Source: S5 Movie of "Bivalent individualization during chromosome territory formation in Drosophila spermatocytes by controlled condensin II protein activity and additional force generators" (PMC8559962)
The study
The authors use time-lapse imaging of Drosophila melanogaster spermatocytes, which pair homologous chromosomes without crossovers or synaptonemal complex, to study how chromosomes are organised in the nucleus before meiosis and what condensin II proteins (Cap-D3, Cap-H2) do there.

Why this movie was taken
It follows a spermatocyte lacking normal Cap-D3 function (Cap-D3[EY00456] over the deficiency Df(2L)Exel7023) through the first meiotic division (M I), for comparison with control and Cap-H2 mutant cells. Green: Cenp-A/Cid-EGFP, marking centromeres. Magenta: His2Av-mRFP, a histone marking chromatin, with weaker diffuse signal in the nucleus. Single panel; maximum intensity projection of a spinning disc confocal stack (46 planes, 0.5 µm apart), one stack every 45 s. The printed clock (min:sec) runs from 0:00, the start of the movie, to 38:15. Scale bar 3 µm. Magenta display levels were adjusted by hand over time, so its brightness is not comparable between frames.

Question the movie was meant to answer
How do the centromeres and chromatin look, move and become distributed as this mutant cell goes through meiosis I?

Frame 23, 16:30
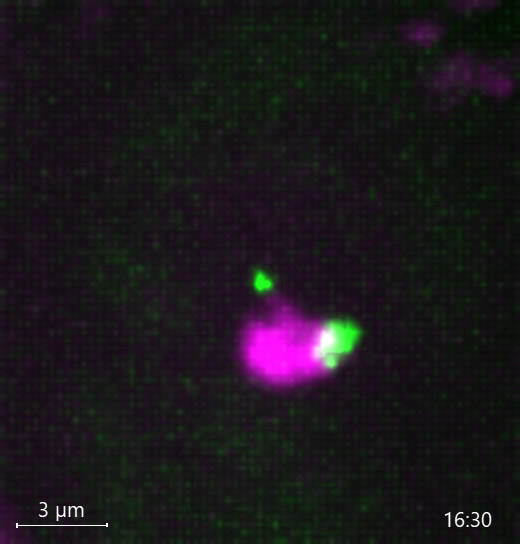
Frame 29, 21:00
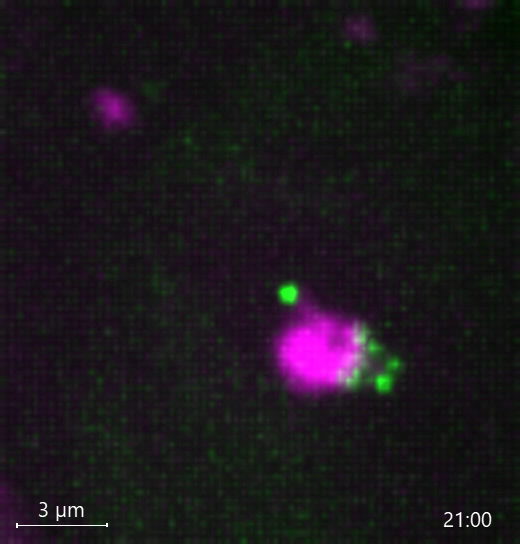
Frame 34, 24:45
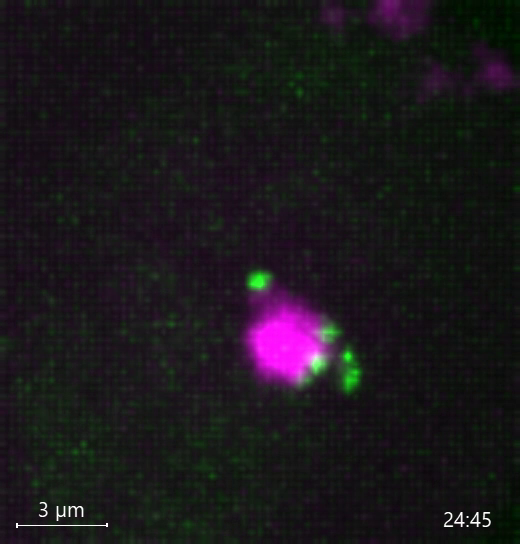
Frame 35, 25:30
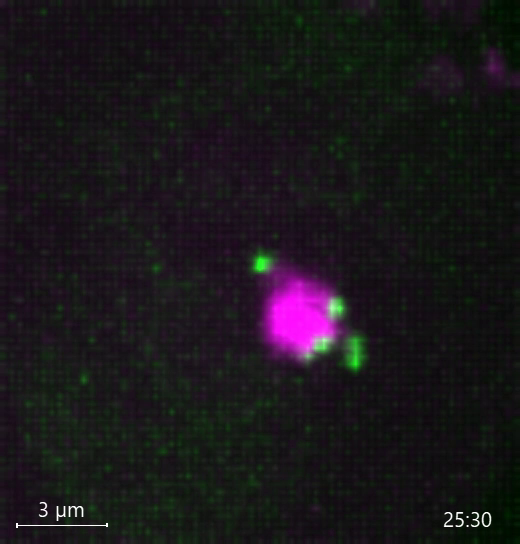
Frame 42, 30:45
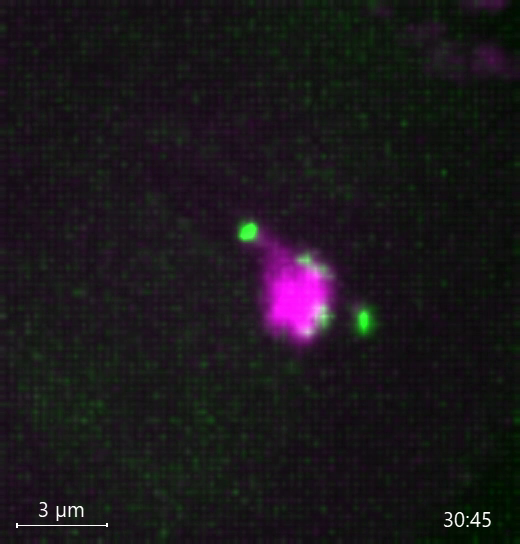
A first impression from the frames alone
A single centromere escapes to one pole with only a small share of chromatin. Seen: one Cid focus leads a His2Av tongue from about 16:30. In anaphase it reaches one side with a faint wisp, while the mass and all other Cid foci go the other way. Established: the four bivalents normally give four homologs per pole. Inference: the wisp looks too small for an average large homolog, yet this centromere visibly pulled chromatin out of the mass. It may be a large chromosome that left most of its arms behind, or a small chromosome dragging tangled non-homologous DNA. Either would be a more drastic result than ordinary nondisjunction, because it would leave an acentric fragment or a broken chromosome. The display was adjusted, so the chromatin fraction is rough.

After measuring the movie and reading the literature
One centromere goes alone, with little chromatin
In one mutant cell (1 of 1 followed to this outcome), a bright centromere pulls free of a clump of tangled chromosomes and goes alone to one pole with very roughly 5-9% of the displayed chromatin, which one whole small chromosome could account for, so breakage is not needed to explain it, although no test here rules breakage out.

What could not be tested comes first: no raw stack, no chromosome label and only one cell. Neither the identity nor the intactness of the escaping chromosome is shown.

A Cap-D3 mutant spermatocyte enters meiosis I with gathered centromeres and one clump of chromatin. One bright centromere stands apart by about 13-14 min, draws out a chromatin tongue and at anaphase reaches one pole alone; everything else goes to the other. The observation is real, in 1 of 1 cell with this outcome.

After the thread parts, the lone side holds 6.7-8.0% of displayed chromatin at one fixed aperture, far above empty cytoplasm. Changing the aperture moves this between about 3% and 10%, and a projection underestimates the thicker mass. The control gives about 21% for one large homolog, 13-15% for the whole XY bivalent and about 1% per chr4-type dot, though at an earlier stage in another cell. The first reader was right that the wisp is too small for a large homolog as displayed. The two options offered, however, left out the sex chromosomes. The Y carries extra Cid-EGFP and its dot has minimal His2Av at this stage (PMC5957430), and in the control one of the two dots nearest the XY body is brighter in 8 of 8 frames. An intact Y is therefore my preferred reading. One result counts against it: the lone dot holds 19-25% of fitted Cid, more than the 15-16.5% of that control dot, so two unresolved centromeres remain a serious rival.

Is there breakage? The thread is beaded in frames 45-46, the gap is at background by frame 47, and no fragment is seen in it. That fits arms sliding free of the clump, but a piece left inside the mass would be invisible.

None of five other movies repeats the outcome, and only one of them is a same-genotype anaphase; it is uneven, with a bridge (Fig 5B). The single Cap-H2 movie shows a milder unequal division, and the single control divides evenly.

The source paper prints this very cell in Fig 4F and reports 4:4 segregation in only 6%, and bridges in 44%, of Cap-D3 anaphases, attributed to coupled centromeres and entanglement. PMC2562520 had already described bridges, a chr4-to-heterolog thread and possible loss of chromosomes or regions. What is left is a rough share and a guess at identity: an extreme example of a published defect, scored low. A summed raw stack with X- and Y-specific satellite labels would settle it.

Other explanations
1. Two unresolved centromeres going together (2:6), for example both chr4 homologs with trapped chromatin. For: Cid about 1.5-2 times average and above the brightest XY-associated control dot; sometimes two-lobed. Against: eight dots are fitted in frames 1 and 3 with the bright top dot as one, and transient sister splitting is known. About 0.28.
2. Single chr4 dragging heterologous chromatin. For: chr4 is most often separated in the mutants; a 4th-to-heterolog thread is known. Against: share above control chr4 dots; the right-hand Cid dot with less red (13-28 versus 32-50 grey levels) is a better chr4 candidate. About 0.13.
3. A large autosome that broke or left its arms behind. For: share well below a control large homolog; beaded, stretched thread. Against: no fragment in the gap. A fragment hidden in the mass cannot be excluded, and no test for it was possible. About 0.1.
4. Projection or display artefact. The event itself is far above the empty-cytoplasm null in both channels (under 0.03); the exact share is not reliable.

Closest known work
PMC8559962 (source; opened in part): nearest, the same cell in Fig 4F and the same defect class; no share or identity given.
PMC2562520 (opened, passages): nearest independent paper. Cap-H2 mutants, and Cap-D3 EY00456 (7 of 20 anaphases bridged), with homologous and heterologous bridges, a 4th-to-heterolog thread, nullo-2 and nullo-3 sperm, and the proposal that stretched chromatin loses whole chromosomes or regions. Differs: fixed preparations, no live 1-versus-rest case in the passages read.
PMC5957430 (opened, passages): Y has higher Cid-EGFP and minimal His2Av at metaphase/anaphase I; normal and univalent cells, not condensin mutants.
PMC6538143 (opened, passages): random univalent segregation in mnm and snm mutants; different cause.
PMC7260282 (opened, passages): condensin I knockdown gives meiotic bridges and aneuploid sperm; different complex.
Left as new: only a rough chromatin share and a tentative identity for one published cell.

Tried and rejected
Automatic local-maximum Cid counting gave 0-8 dots per frame because of clipping; Gaussian fits replaced it but merge dots over the mass, so seven separate foci at the other pole were not proven. My first calibration, equal halves of the XY bivalent, was weakened by the aperture test and by the reported low His2Av at the Y dot. Shares before frame 47 were not used because the thread touches the saturated mass. Absolute magenta was not compared between frames or movies. Searches returned no closer live case. A check was a mistaken tool name and gave nothing.

